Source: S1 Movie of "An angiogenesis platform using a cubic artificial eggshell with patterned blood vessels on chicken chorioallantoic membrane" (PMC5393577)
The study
The authors culture chick embryos in a transparent cubic artificial eggshell, made of a polycarbonate frame and six oxygen-permeable PDMS (silicone) membranes. Egg contents are moved into the cube after 3 days of incubation (39°C, 80% relative humidity). They study the chorioallantoic membrane (CAM), the vascularised extraembryonic membrane that serves the embryo's respiration, and test how the design of a side wall affects its blood vessels.

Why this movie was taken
It shows the plain condition, a flat lateral side membrane with no channel or chamber, to be compared with patterned walls filmed in other movies. It is a time-lapse of the lateral side taken with a digital microscope (Leica Z16APO), from day 3 to about day 8 of incubation. No fluorescent marker or genetic modification is described. The frame interval and scale are not given. The file opens with a title card and ends with a laboratory logo; these are not data. Any panel layout or printed clock is unknown from the text.

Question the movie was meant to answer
What, if anything, happens to CAM blood vessels at a flat side wall over this period, and how are they distributed and oriented?

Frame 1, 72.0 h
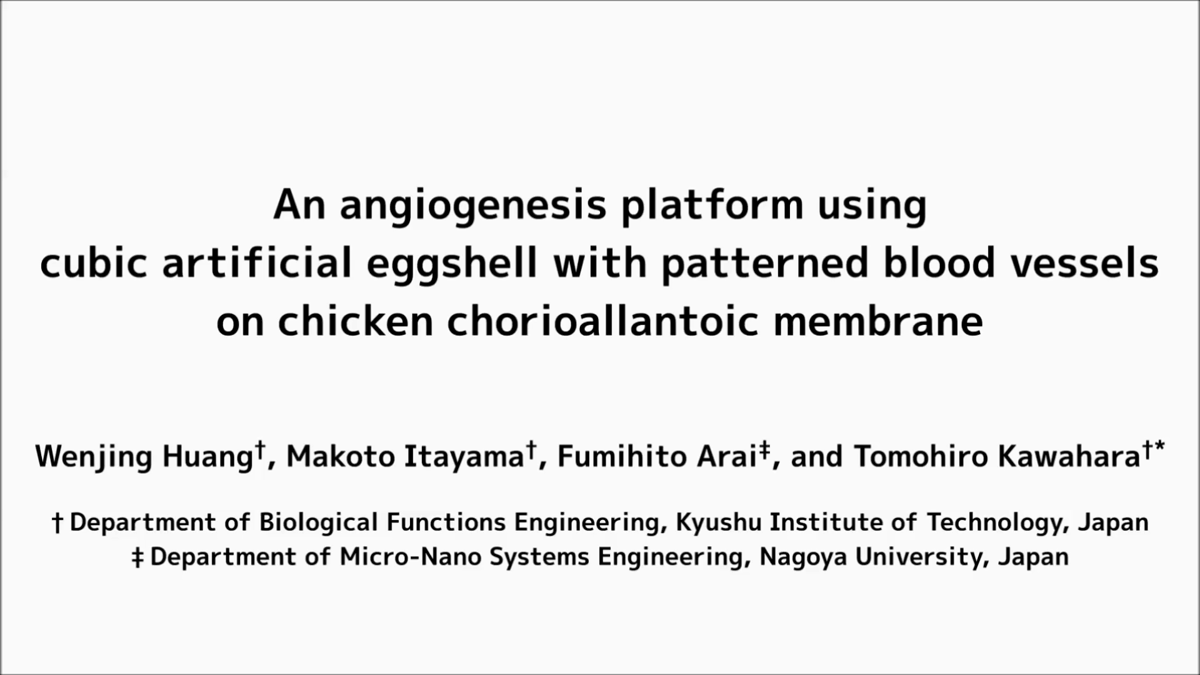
The system is the chick's extraembryonic respiratory organ, the chorioallantoic membrane (CAM), which here will meet a flat, oxygen-permeable PDMS side wall instead of porous shell. In normal eggs, the allantois buds from the hindgut at about day 3, and its mesoderm fuses with that of the chorion from about day 4 to 5. The resulting sheet spreads beneath the shell, carrying allantoic arteries and veins. Endothelial cells in its mesoderm sprout, proliferate and split existing vessels, guided by signals such as VEGF. Blood flow then remodels the plexus into a branching tree, whose capillaries take up oxygen beneath the chorionic epithelium. Until then, the yolk sac circulation does most of the gas exchange.

The experiment asks whether CAM vessels reach a featureless wall and, once there, whether they take any preferred direction without a channel or chamber to guide them. With no label, haemoglobin in red cells should provide most of the vessel contrast.

This opening frame is only a title card, so it shows no tissue and the 72 h label cannot establish a biological state. From the known timetable, the embryo at transfer probably has a beating heart, a yolk sac circulation and a barely emerging allantois, with no CAM yet at the side wall.

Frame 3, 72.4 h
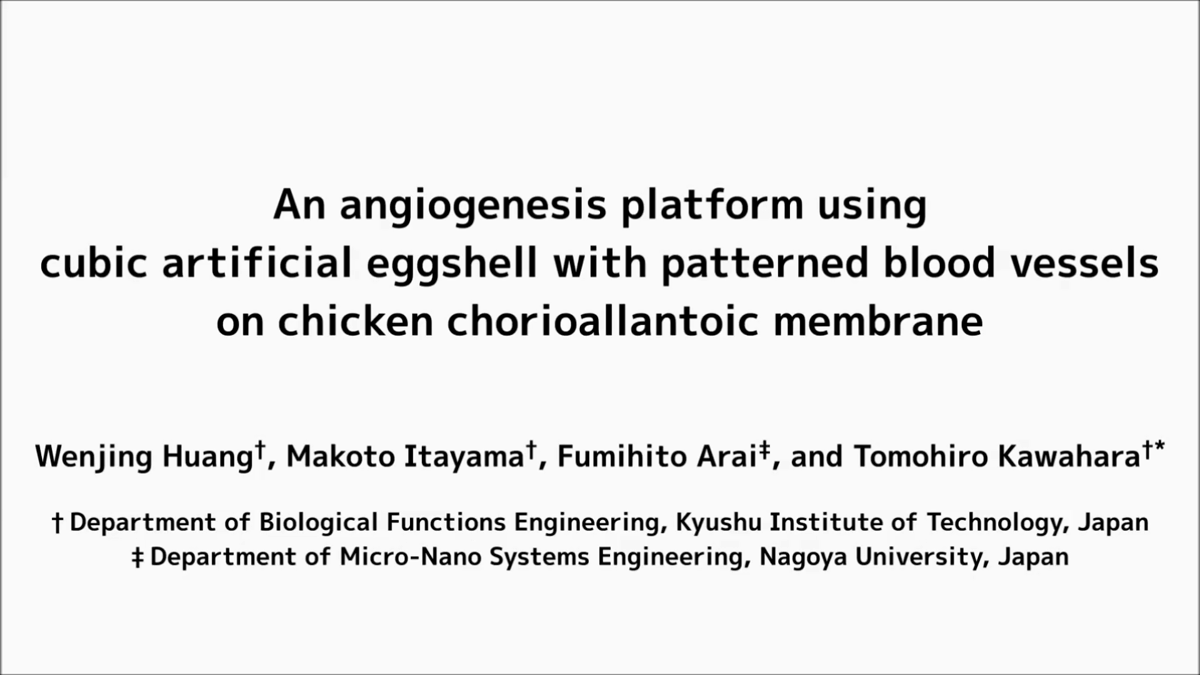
The embryo and its membranes are still out of view: the title card is unchanged, so this interval says nothing about whether vessels have reached the flat wall. The absence of vessels here is an absence of data, not evidence of an avascular wall, and the 0.4 h between labels should not be counted as developmental time, because the card was added to the recording.

The first frame that shows tissue will have to serve as the baseline. At day 3, the vessels most likely to carry blood are those of the yolk sac, so any early vessel near the wall should not be assigned to the CAM on its red-cell contrast alone. Its connection to the allantois or yolk sac, and its depth relative to the wall, would be better guides.

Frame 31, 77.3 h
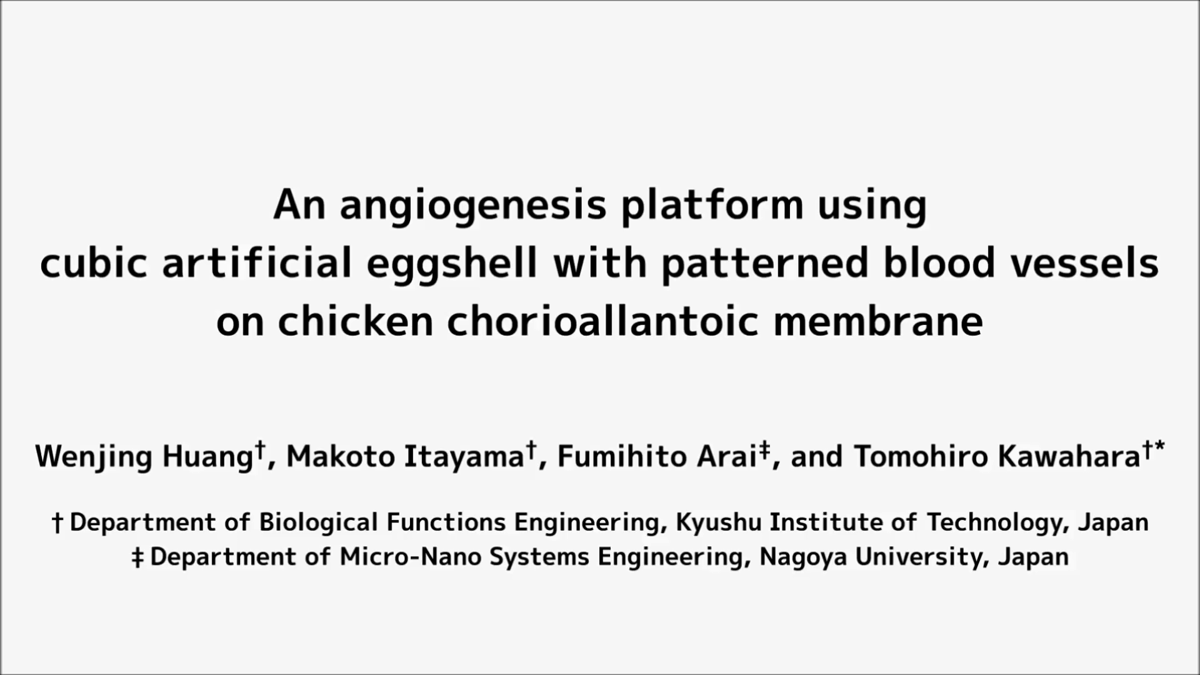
The embryo and its extraembryonic membranes are still not in view. The title card persists and its background is one slight step darker, with no tissue showing through, so nothing can be said about vessel growth or oxygen supply at the flat wall.

The label has advanced by about 5 h, but this is time spent on the card and should not be read as development from 72 to 77 h. That matters because in normal eggs the allantois enlarges quickly from late day 3 into day 4. If the label were trusted, the first tissue frame could be judged several hours too old, and vessel arrival at the wall would seem late. The stage of that first frame should therefore be taken from a printed clock, if there is one, or from the anatomy: whether only yolk sac vessels carry blood, or an allantoic sac is already present.

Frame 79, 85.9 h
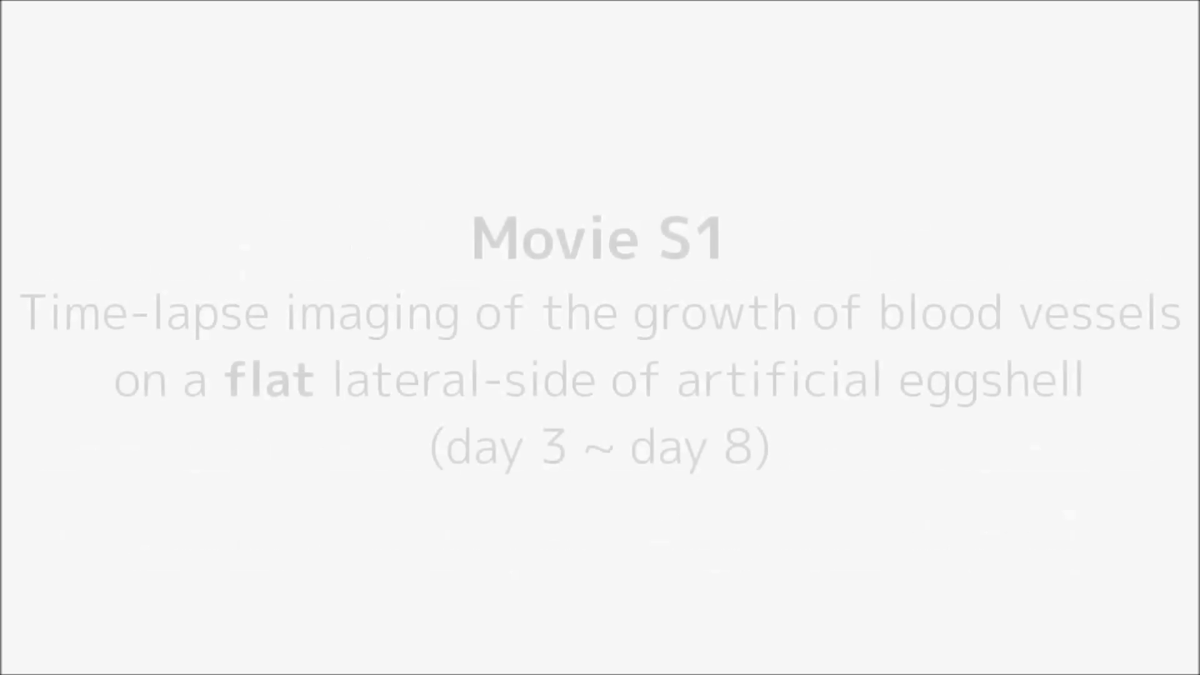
The embryo and its membranes remain out of view, so this interval gives no evidence about vessel growth at the flat wall. A second caption card has replaced the first. The faint traces around the lettering are not vessels, and the 8.6 h between labels is again not developmental time.

The caption does confirm the condition, a flat lateral side followed from day 3 to day 8. In normal eggs that period takes in the allantois budding, its fusion with the chorion and rapid spread of the young CAM. The recording could therefore catch the handover from yolk sac to CAM circulation at this wall. Because the CAM must spread outward and down from near the embryo, its vessels will probably reach a side wall well after the start, but only tissue frames can show when.

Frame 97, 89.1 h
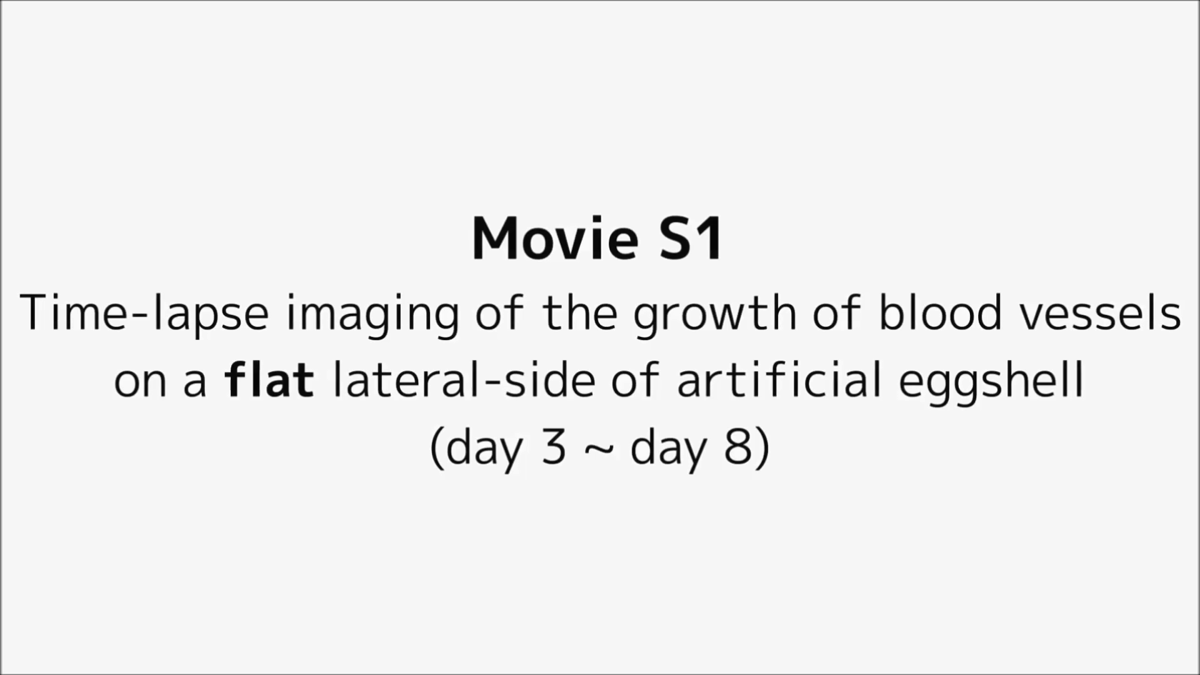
The embryo and its membranes are still out of view. Only the caption has come up to full strength, so this interval shows no vessel growth at the flat wall, and its 3.2 h are not developmental time. The faint traces around the lettering have gone, which supports the earlier reading that they were not tissue.

The caption speaks of blood vessels growing on the wall, but that is the authors' description and not yet something seen. Two processes could bring vessels there. The expanding allantois could carry an already perfused CAM across the wall as a sheet, or endothelial cells in membrane already lying against it could sprout and split vessels in place. In the tissue frames, an advancing membrane edge with vessels moving behind it would favour the first, while new branches between stationary vessels would favour the second. In normal eggs the CAM does both.

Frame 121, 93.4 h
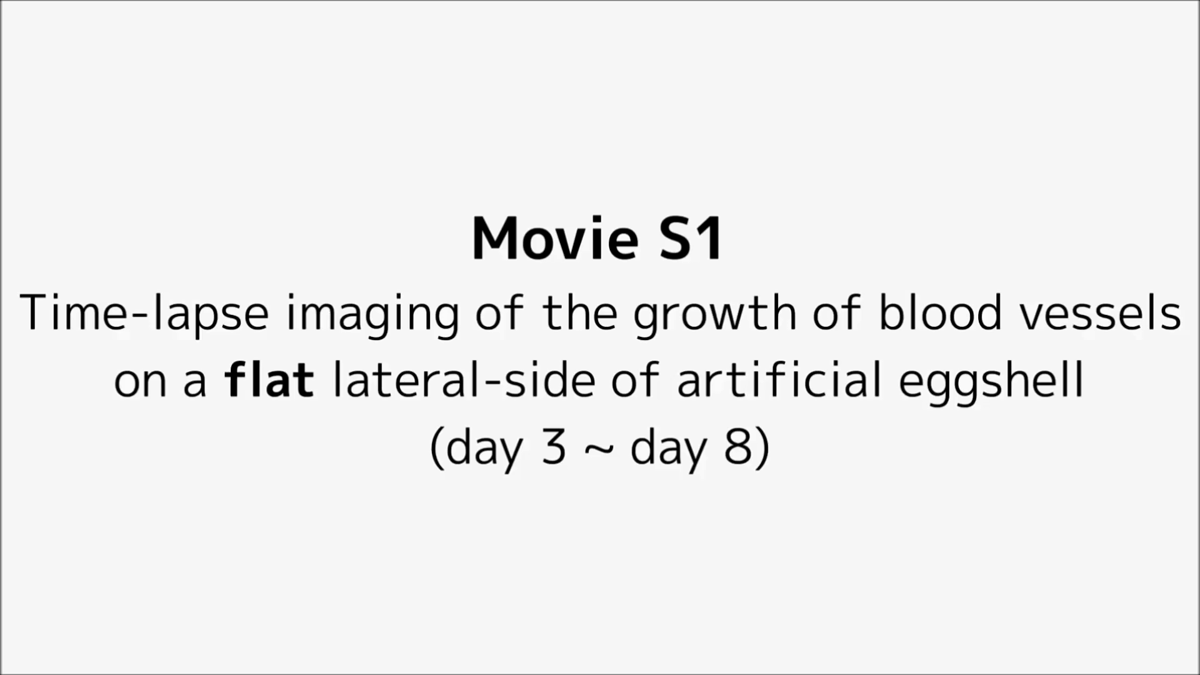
The embryo and its membranes are still hidden behind the unchanged caption, so this interval shows no vessel growth at the flat wall, and its 4.3 h are not developmental time.

The card does affect how later rates should be read. If the labels spread the whole day 3 to day 8 period across the file, title cards included, the tissue frames must cover those five days in less labelled time than they really took. Any speed of membrane spread or vessel extension worked out from the labels would then be too high, and early stages would look too old. The order of events would still hold: whether the membrane arrives before its larger vessels, and whether branches appear before or after the main vessels widen. That order will be safer evidence than hours for how the CAM colonises this wall.

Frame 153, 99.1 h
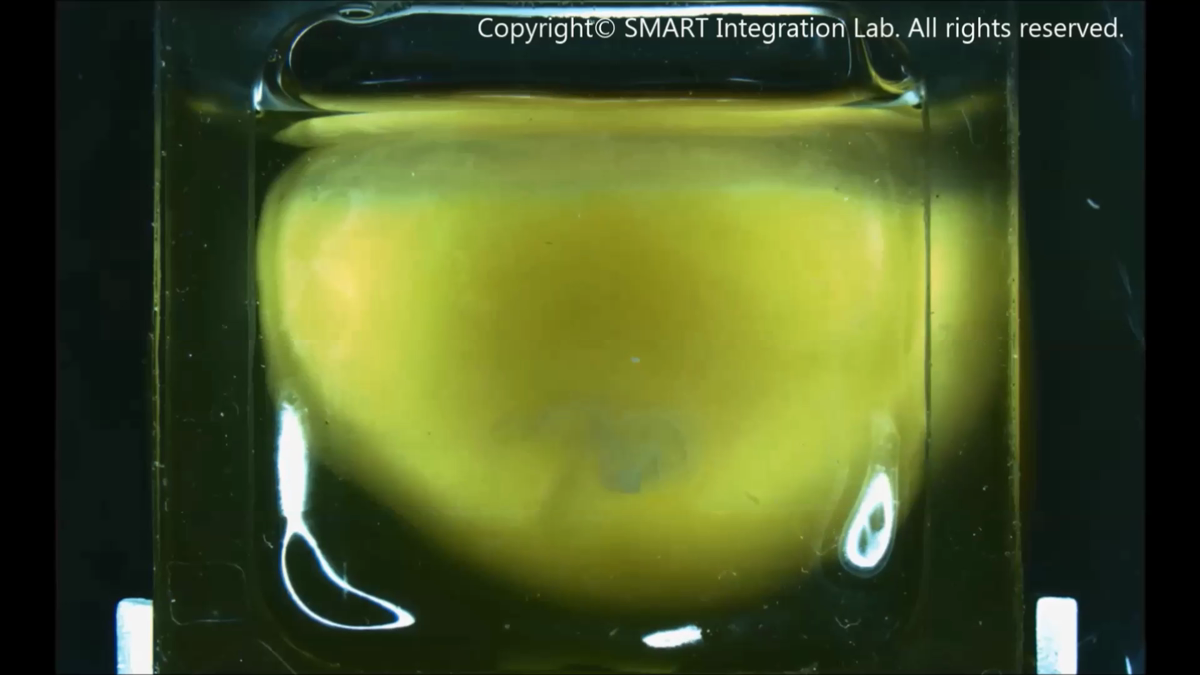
The flat wall starts without visible vessels. The yolk fills most of the cube, rounded below and surrounded by clear albumen, but no blood-filled branches cross the face nearest the wall. This is the first usable baseline, and it fits my expectation that the CAM has not yet arrived. Small or unperfused vessels could still escape detection, because the near surface is soft in focus and contrast depends on blood.

The embryo is not identifiable. At about day 3 it normally floats uppermost on the yolk with the yolk sac's vascular area around it, so its circulation is probably above this side view. The paler zone along the upper yolk may be subembryonic fluid, thinned albumen or the spreading blastoderm; without vessels it cannot be called CAM. The grey patch low on the yolk is also unexplained, possibly denser albumen or chalaza.

No clock is printed, so despite the 99.1 h label the tissue is probably near day 3.

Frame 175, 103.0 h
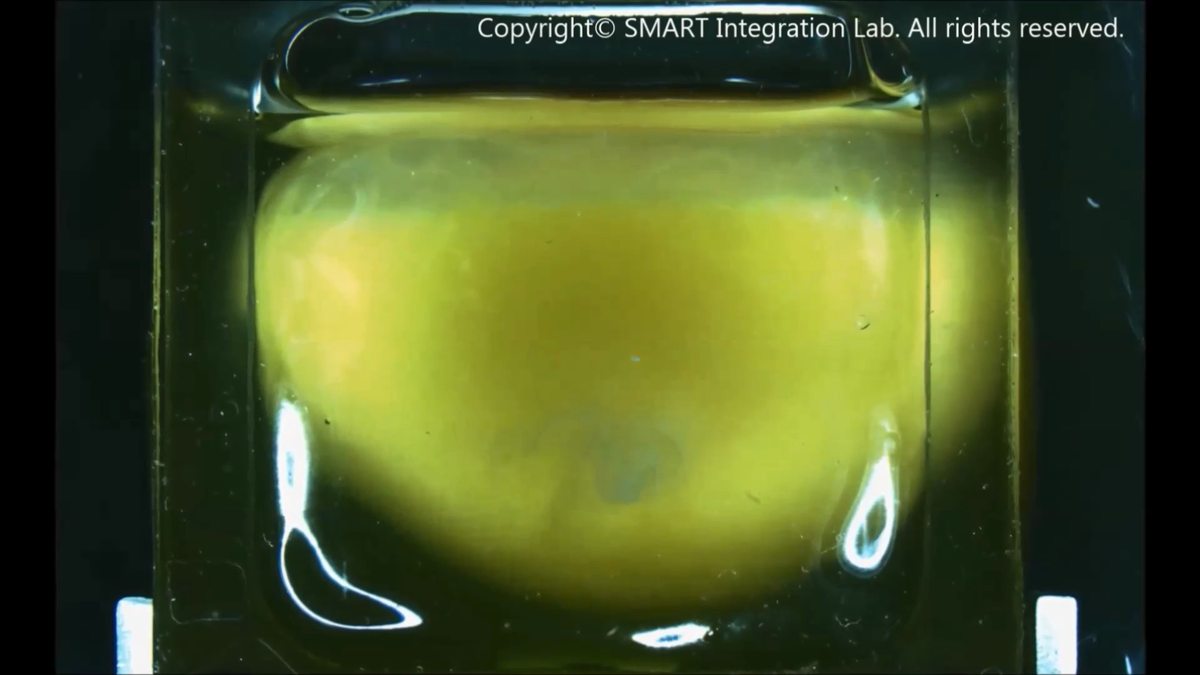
The flat wall still has no visible blood-filled vessels, but the yolk's fluid compartments are probably shifting. The pale layer along the upper yolk deepens slowly and steadily, its lower border settling slightly against the denser yolk. The yolk also broadens a little toward the side walls.

Both changes favour subembryonic fluid among the explanations I left open for the pale zone. In normal eggs at this stage, yolk sac cells pump sodium inward and water follows from the albumen, building a watery, low-density layer beneath the embryo. Thinning albumen or slow sagging of the yolk could give a similar look, so this is still a guess.

Faint pale strands have become clearer within the layer near one upper corner. They branch little and lack blood contrast, so they are more likely folds or albumen strands than vessels. If the yolk keeps swelling, it would press its surface membranes toward the wall before any CAM arrives.

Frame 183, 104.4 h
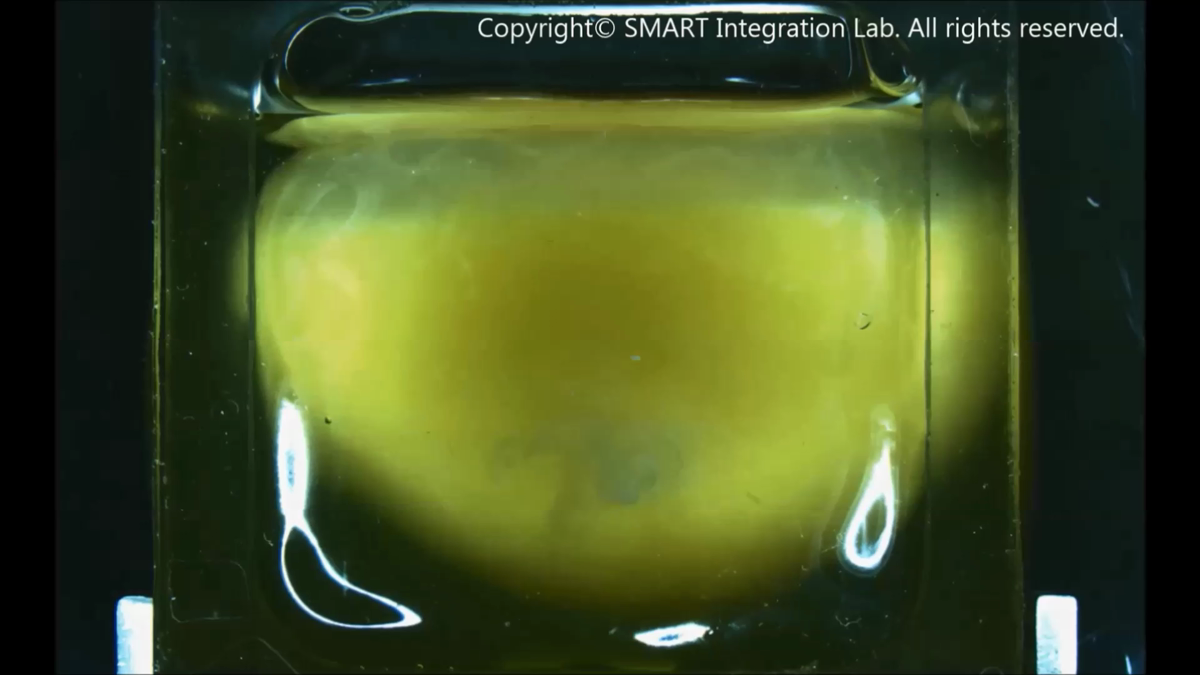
The flat wall still has no visible blood-filled vessels, and the system barely changed over this short interval. The pale layer along the upper yolk persists. Its lower border settles a little further at one flank, while elsewhere any movement is no larger than the variation between neighbouring frames. Such uneven settling neither strengthens nor weakens the subembryonic fluid reading. Sodium-driven water uptake works over many hours in normal eggs, so a change this small is compatible with it, but also with slow mixing of thinned albumen.

The pale strands in the upper corner keep their wispy form, without blood contrast or any new branch, which still favours folds or albumen over vessels. The grey patch low in the yolk stays in place, so it shows no sign of growing or migrating tissue. The flanks of the yolk brighten and dim repeatedly, probably with the lighting, and this should not be taken as perfusion.

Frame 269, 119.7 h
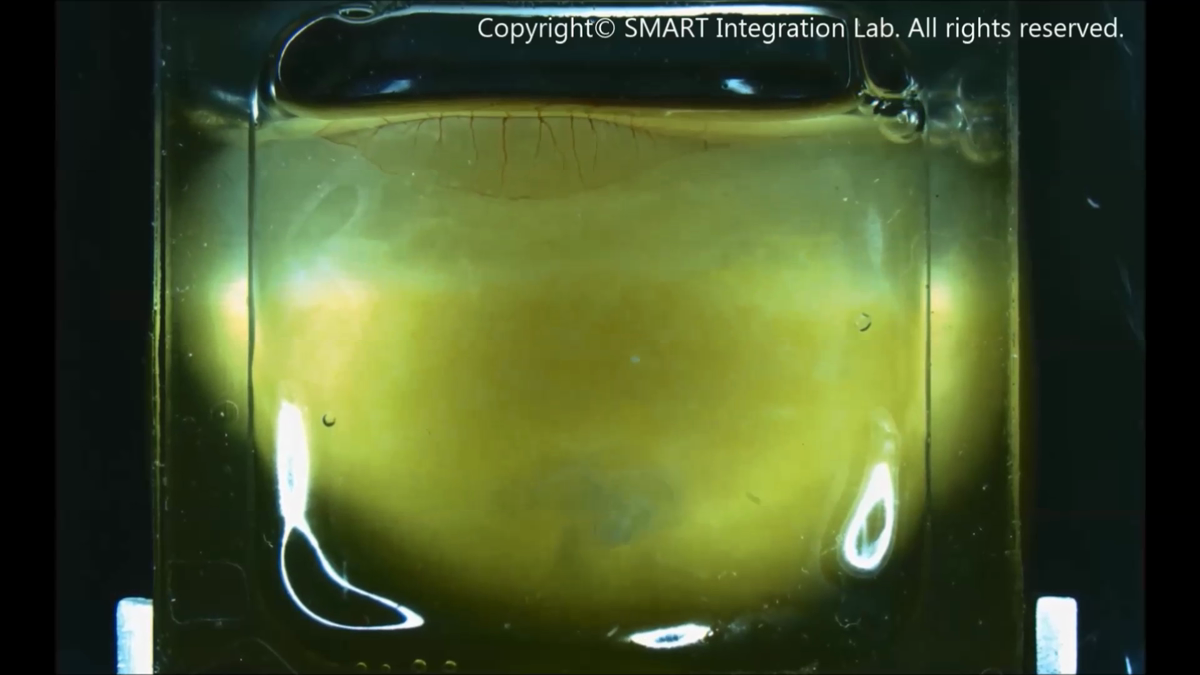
The first blood-carrying vessels have come over the top of the yolk onto the side facing the flat wall, and they are probably yolk sac vessels rather than CAM. They first show as short stubs at the upper margin, then lengthen downward as a row of roughly parallel branches. A thin vessel now arcs around their lower limit, enclosing a faintly darker sheet. That fits the terminal sinus, the marginal vessel bordering the yolk sac's vascular area, which normally spreads over the yolk at this stage. An early CAM edge is less likely but not excluded, since no connection to the embryo is visible.

The branches and the arc descend together, so the tissue is advancing as a perfused sheet, by growth, by sliding over the swelling yolk, or both. Their downward course probably reflects this spread, not guidance by the wall.

The pale layer has also deepened clearly and the yolk has broadened, strengthening the subembryonic fluid reading. The pale corner strands remain bloodless.

